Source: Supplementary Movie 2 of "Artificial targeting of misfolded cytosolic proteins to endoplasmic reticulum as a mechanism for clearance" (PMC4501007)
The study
The authors express normal and misfolded variants of cytosolic proteins in cultured mammalian cells and ask where the variants are located and how stable they are. NAT1 R64W is a naturally occurring misfolded variant of the cytosolic enzyme arylamine N-acetyltransferase 1.

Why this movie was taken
To follow the protein in living cells after proteasome inhibition is lifted. Human 293T cells co-express EGFP-NAT1 R64W (green) and mCherry-Sec61β (red, endoplasmic reticulum marker). They were treated with the proteasome inhibitor MG132 (2 µM) for six hours, then exchanged into fresh medium without MG132 and with cycloheximide (30 µg/mL), which blocks new protein synthesis. Single panel, two colours merged; spinning disk confocal at 37 °C, described as maximum intensity projection. Images every 5 min; 81 frames in the file. No clock or scale bar is printed in the two frames checked; the delay between medium exchange and the first frame is not stated.

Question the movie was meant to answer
After MG132 is removed and synthesis is blocked, what happens over time to the amount and position of the green protein, and how does it relate to the red marker?

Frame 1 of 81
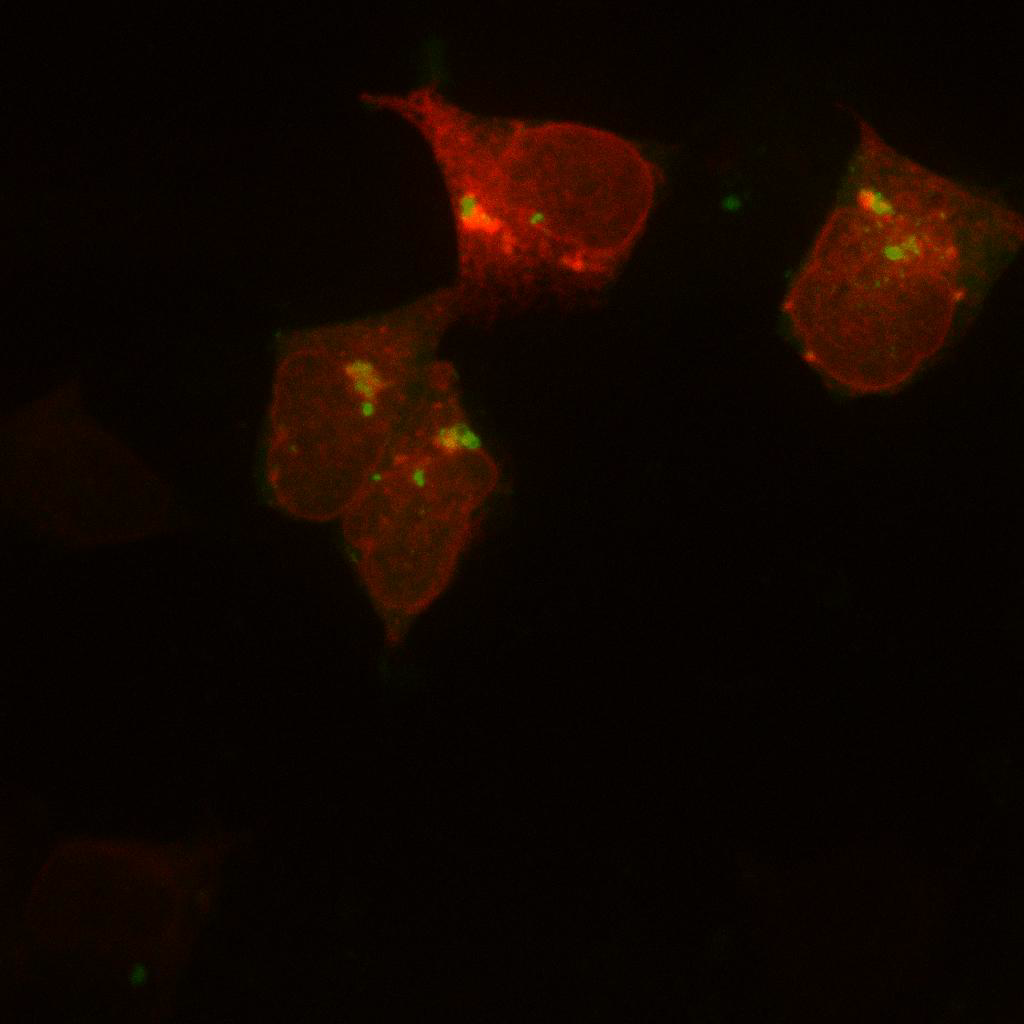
These 293T cells are holding a backlog of misfolded cytosolic enzyme. In mammalian cells, chaperones and ubiquitin ligases generally recognise such proteins and pass them to the proteasome. When MG132 blocks that exit, the excess is often gathered into inclusions, commonly near the nucleus. MG132 inhibits reversibly, so its removal should let proteolysis resume, while cycloheximide stops replenishment. A later fall in EGFP-NAT1 R64W would therefore suggest clearance, by proteasomes or by autophagy, although bleaching or dispersal of inclusions into the cytosol must be considered too.

At this first time point the cells hold two pools. Each of the four well-labelled cells concentrates EGFP-NAT1 R64W in a few compact inclusions beside or over the nucleus, and the isolated cell adds many fine puncta. A much dimmer diffuse signal fills each cell; because it spreads so widely, the soluble pool could hold as much protein as the inclusions, although some of that signal may be autofluorescence. mCherry-Sec61β, a tail-anchored ER membrane protein, traces the nuclear envelope and the cytoplasmic ER, and also forms dense juxtanuclear patches. Some inclusions overlap these patches or abut them, while others show little marker enrichment. The patches could be crowded ER membrane or Sec61β itself accumulated under proteasome inhibition. Because this is a projection, overlap could also be stacking in depth, so it does not yet show that the inclusions are attached to or inside the ER.

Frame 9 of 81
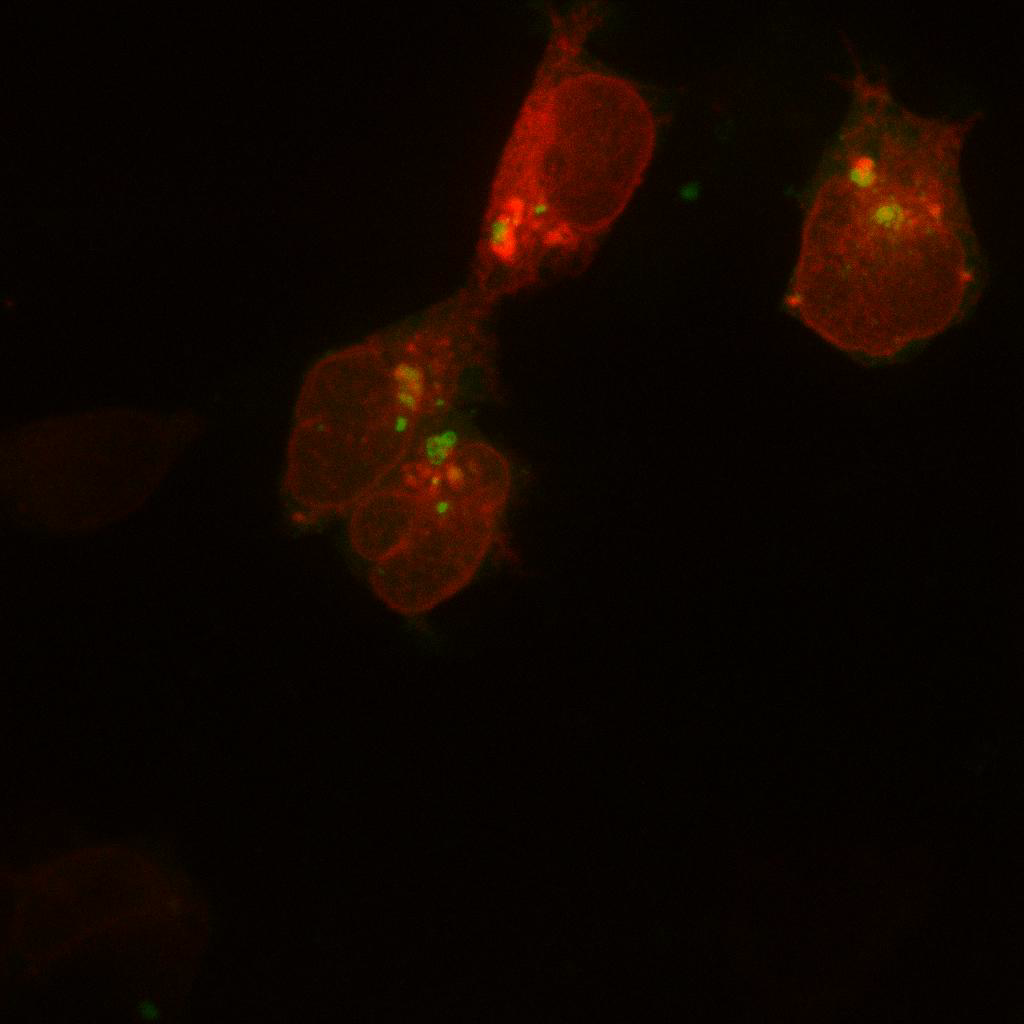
About 40 minutes on, the cells have begun to lose stored EGFP-NAT1 R64W, but only modestly: signal in inclusions is down by about a tenth. The loss is uneven. The touching pair and the brightest Sec61β cell together lose about a sixth, while the isolated cell loses nothing measurable, so proteolysis may be resuming at different times or meeting different loads. The diffuse pool stays level, which argues against large-scale dissolution into the cytosol.

The more obvious change is rearrangement. In the lower cell of the touching pair, the largest inclusion moves off a Sec61β-rich patch early on and stays apart from it, now as a lobed cluster around darker centres. That suggests several aggregates grouped together, or protein around an unlabelled core such as a vesicle. This inclusion is therefore not permanently tied to that patch, so their initial overlap was at least partly proximity. Elsewhere the association holds: the neighbour's cluster still overlaps marker, and the isolated cell's inclusions round up while one stays against its patch. The cells meanwhile change shape and move, so they remain active.

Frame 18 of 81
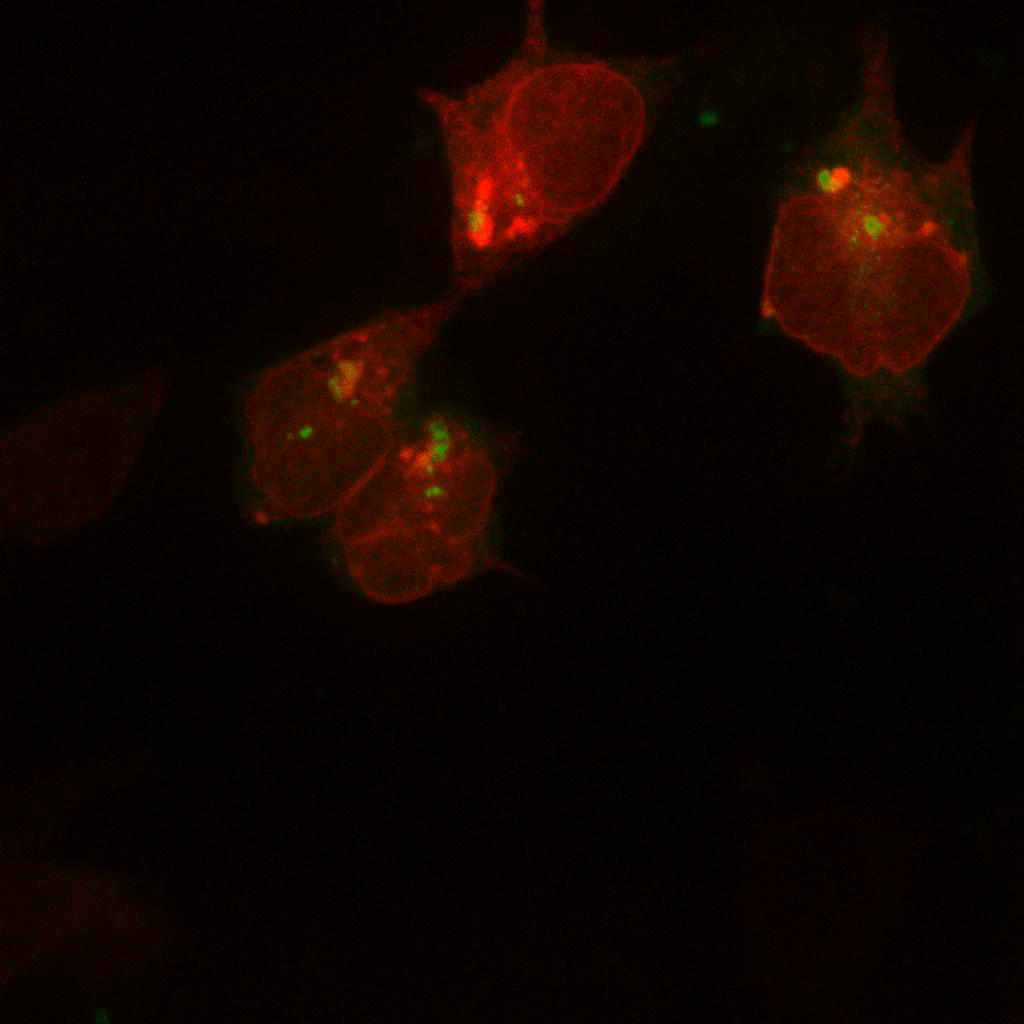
About 85 minutes in, the cells keep moving and reshaping their inclusions while steadily reducing them. Inclusions now hold about a fifth less EGFP-NAT1 R64W than at the start, with losses in every cell and the largest in the brightest Sec61β cell. The diffuse pool falls slightly too, so the missing protein has not simply dispersed. An EGFP body outside the cells keeps its brightness, which makes bleaching or focus a poor explanation for this early loss and favours turnover.

Association with the ER marker is variable. In the isolated cell, an inclusion swings around its Sec61β patch without leaving it, suggesting a stable contact. In the upper cell of the pair, a small body probably leaves the marker-overlapping cluster and within about ten minutes lies over the nucleus; in projection it may be above, below or in a nuclear fold. The lower cell's lobed cluster touches its Sec61β patch again and then stretches into a row, so separation was not final.

Motor transport or cell-shape change could drive these movements, as cells extend processes and the link between neighbours thins.

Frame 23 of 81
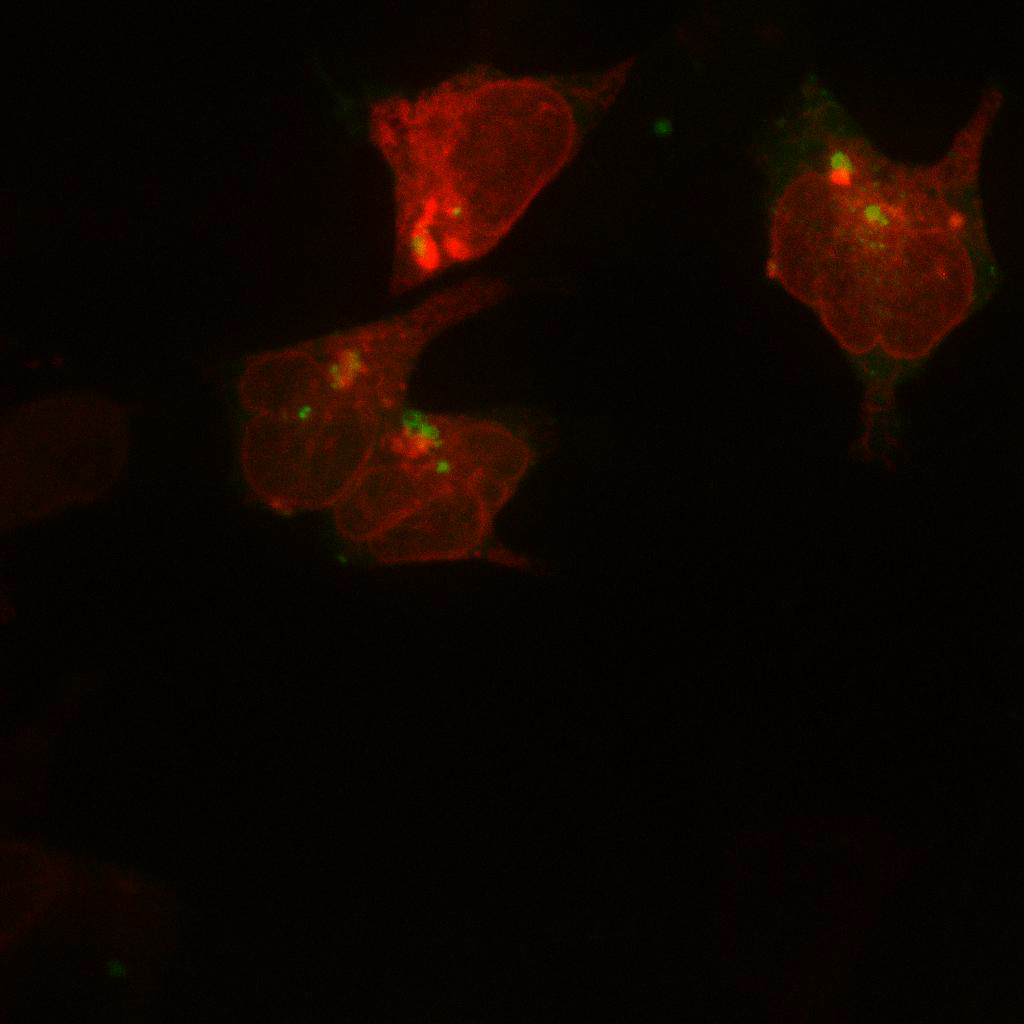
By about 110 minutes the cells have cleared roughly a third of the EGFP-NAT1 R64W first held in inclusions, about a tenth of it since the last note, while every labelled cell still keeps some. The diffuse pool dips rather than rises, and the EGFP body outside the cells remains as bright as before, so gradual degradation fits better than release or bleaching.

The ER association looks firmer in places. In the isolated cell, the inclusion keeps turning about its Sec61β patch without separating, and in the brightest Sec61β cell inclusion and patch travel together as the cell shifts. In the lower cell of the pair, the row folds back into a ring-like cluster against its patch, favouring repeated or flexible contact over fixed attachment.

The upper cell's nucleus now shows two lobes, and its small inclusion lies near their boundary. This makes a cytoplasmic fold more likely than an intranuclear position, though projection cannot settle it. This cell has also lost its thin contact with the brightest Sec61β cell, yet keeps its process extended.

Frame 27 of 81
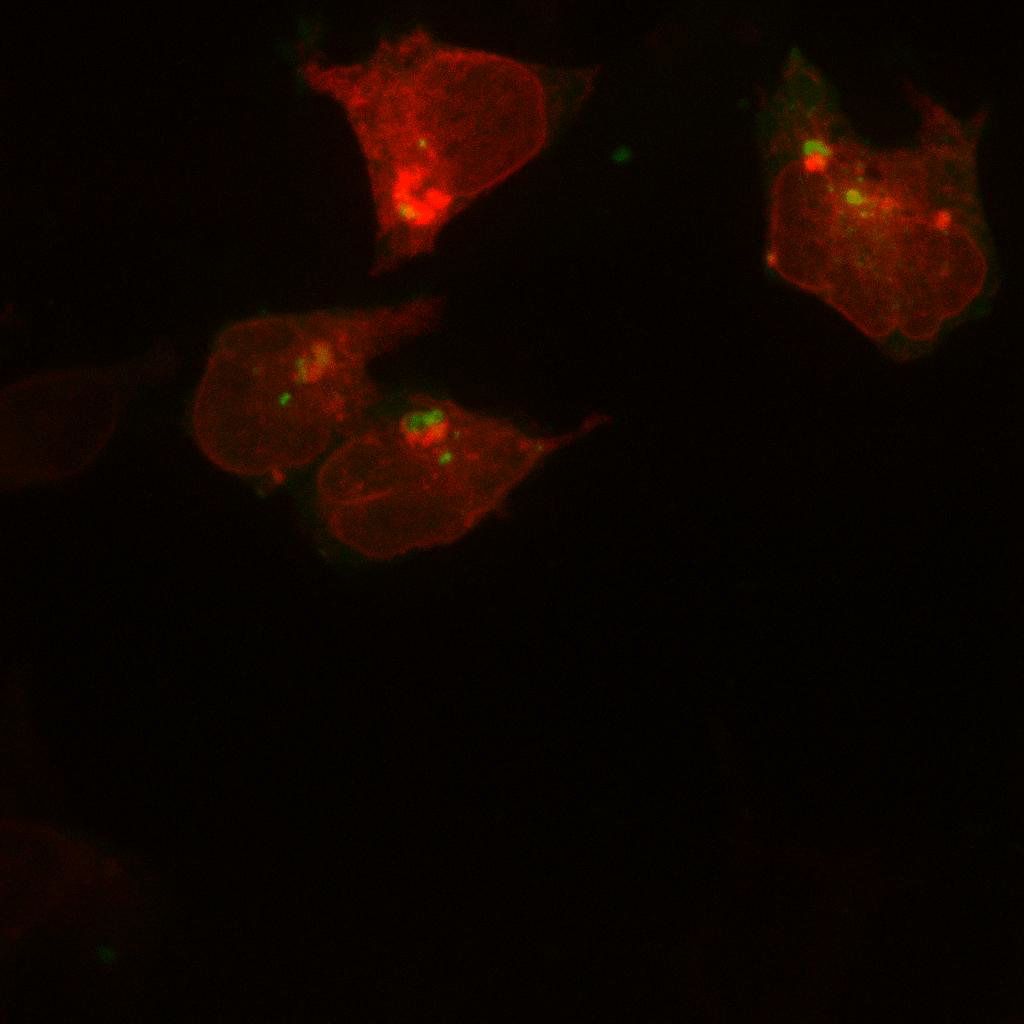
By about 130 minutes the cells still hold about two thirds of the EGFP-NAT1 R64W first packed in inclusions, and the loss continues in nearly every cell. The brightest Sec61β cell and both cells of the pair all weaken, while the isolated cell's stores change least. The diffuse pool does not gain what the inclusions lose, so gradual turnover still fits best.

Contact with the ER marker tightens. In the lower cell of the pair, the lobed cluster gathers into a compact ring around a darker centre, cupped by its Sec61β patch. The two therefore probably share an anchoring site or are packed together by the same transport, perhaps toward the centrosome, which is unlabelled. In the isolated cell, inclusion and patch stay joined while a long process retracts within five minutes, so this contact withstands rapid cell reshaping.

The upper cell's two nuclear lobes merge into a smoother outline, yet the small inclusion remains over the nucleus. This weakens my fold explanation: the inclusion may lie above, below or inside the nucleus. Meanwhile the pair's cell bodies draw apart, and the lower cell exchanges one process for another.

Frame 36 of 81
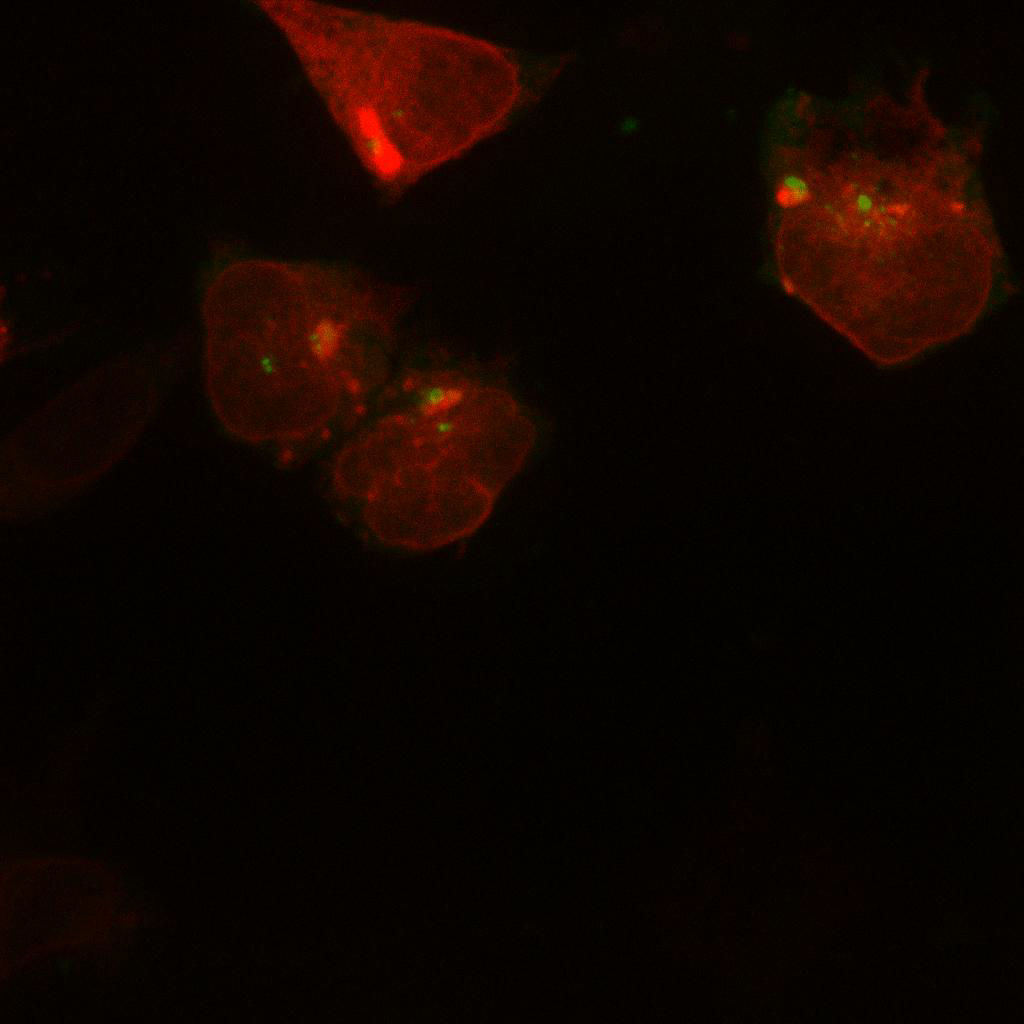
By about 175 minutes the cells have cleared about half of the EGFP-NAT1 R64W they first held in inclusions, and the loss is now quicker and easy to see. In the lower cell of the pair, the ring opens into a row within ten minutes, then shrinks to a compact remnant still touching its Sec61β patch, and its companion inclusion shrinks too. The neighbour's cluster loses EGFP signal relative to the marker, and little remains in the brightest Sec61β cell. The diffuse pool does not rise, so degradation fits better than simple release; an EGFP body outside these cells now dims as well, so bleaching or focus may add to the loss in this interval.

Clearance is uneven: the isolated cell still holds more than three quarters of its starting store in bright inclusions, one still paired with its patch, whereas the other three cells together keep about a third. The lower cell's ring was a passing arrangement, while contact with the marker lasts longer.

The pair retracts processes, and the lower cell's nuclear envelope becomes heavily folded, perhaps through contraction or accumulating stress. The upper cell's small inclusion remains over the nucleus.

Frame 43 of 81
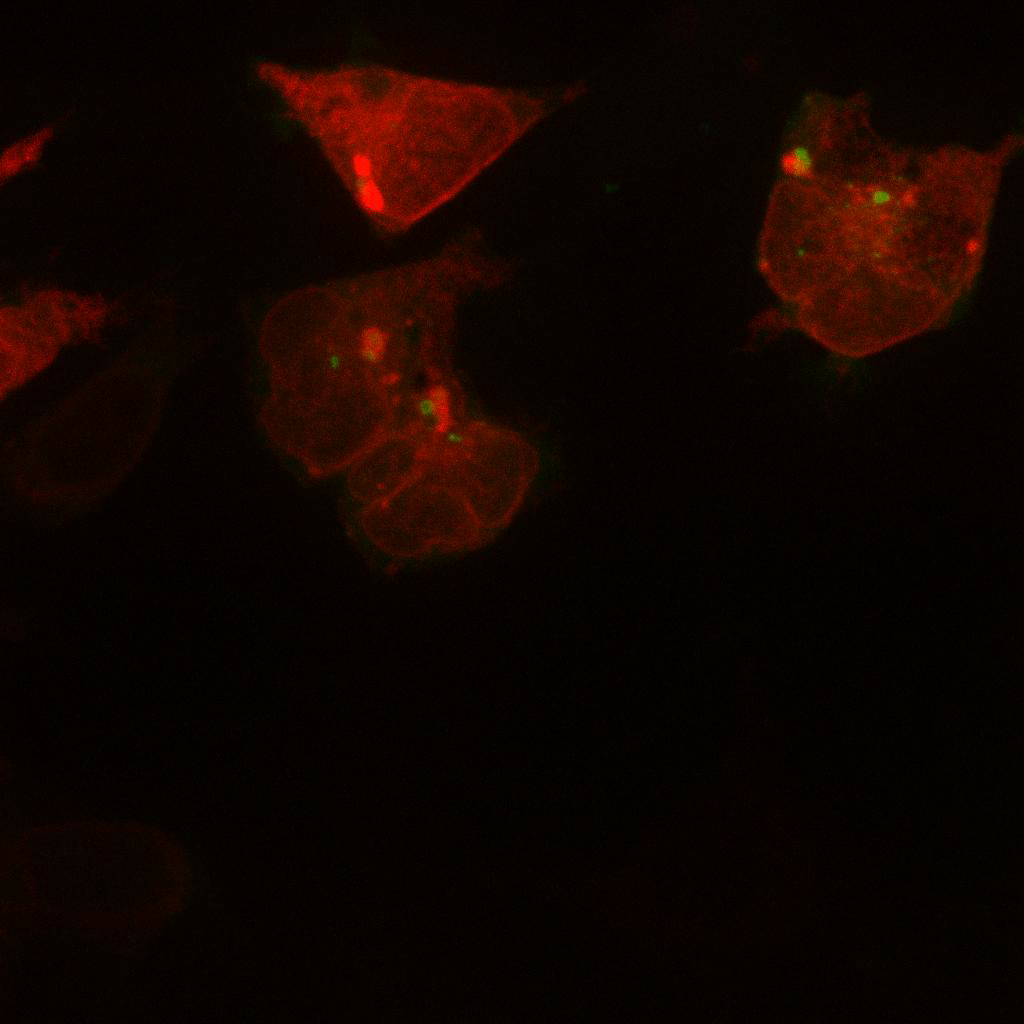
By about 210 minutes the cells are clearing stored EGFP-NAT1 R64W faster: about a third of what remained 35 minutes earlier is gone, leaving a third of the starting store. The upper cell's marker-overlapping cluster loses half its EGFP, the brightest Sec61β cell keeps only specks, and the lower cell's larger inclusion shrinks, while the isolated cell's central inclusion changes little. No diffuse pool builds up, so degradation remains likely, though the EGFP body outside the cells fades too and bleaching or focus may account for part of the loss.

The Sec61β patches outlast much of the EGFP, so the two are probably not removed as one unit. In the lower cell, a small ring-like inclusion stays against its patch as the patch elongates; the isolated cell keeps its pair joined too. The upper cell's small inclusion moves toward its cluster, then partly back, which suggests it slides over the nucleus in cytoplasm, although nuclear rotation could contribute.

The pair's bodies press together again and the upper cell spreads a broad process. The lower cell's nuclear folds resolve into a few large lobes, so that shape is dynamic and need not signal accumulating stress.

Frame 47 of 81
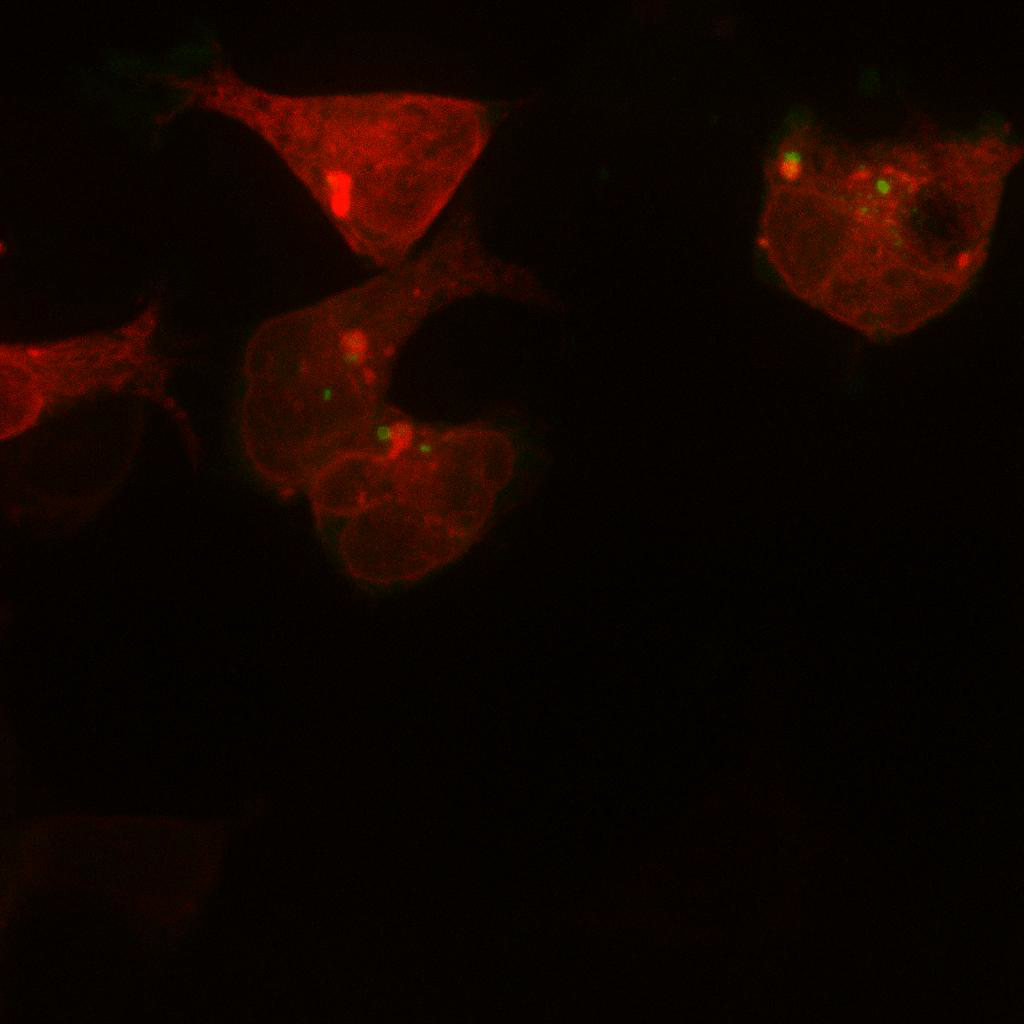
By about 230 minutes the cells have cleared about a further fifth of the EGFP-NAT1 R64W still in inclusions, leaving roughly a quarter of the starting store. Every cell contributes, now including the isolated cell, whose paired and central inclusions both lose about a fifth. The diffuse pool does not grow, so degradation continues to fit.

ER contacts persist while their geometry changes. In the lower cell, the Sec61β patch shortens into a compact body as the process beside it withdraws, yet the small ring-like inclusion stays attached. The isolated cell's pair turns until the inclusion caps its patch. In the upper cell, residual EGFP becomes more distinct at one edge of the marker patch, so the two materials may be adjoining rather than mixed. Its small inclusion tumbles over the nucleus without leaving. The brightest Sec61β cell's two patches draw together, perhaps fusing.

The isolated cell also opens a large region lacking both markers, possibly a vacuole or locally thinned cytoplasm, so damage cannot be inferred.

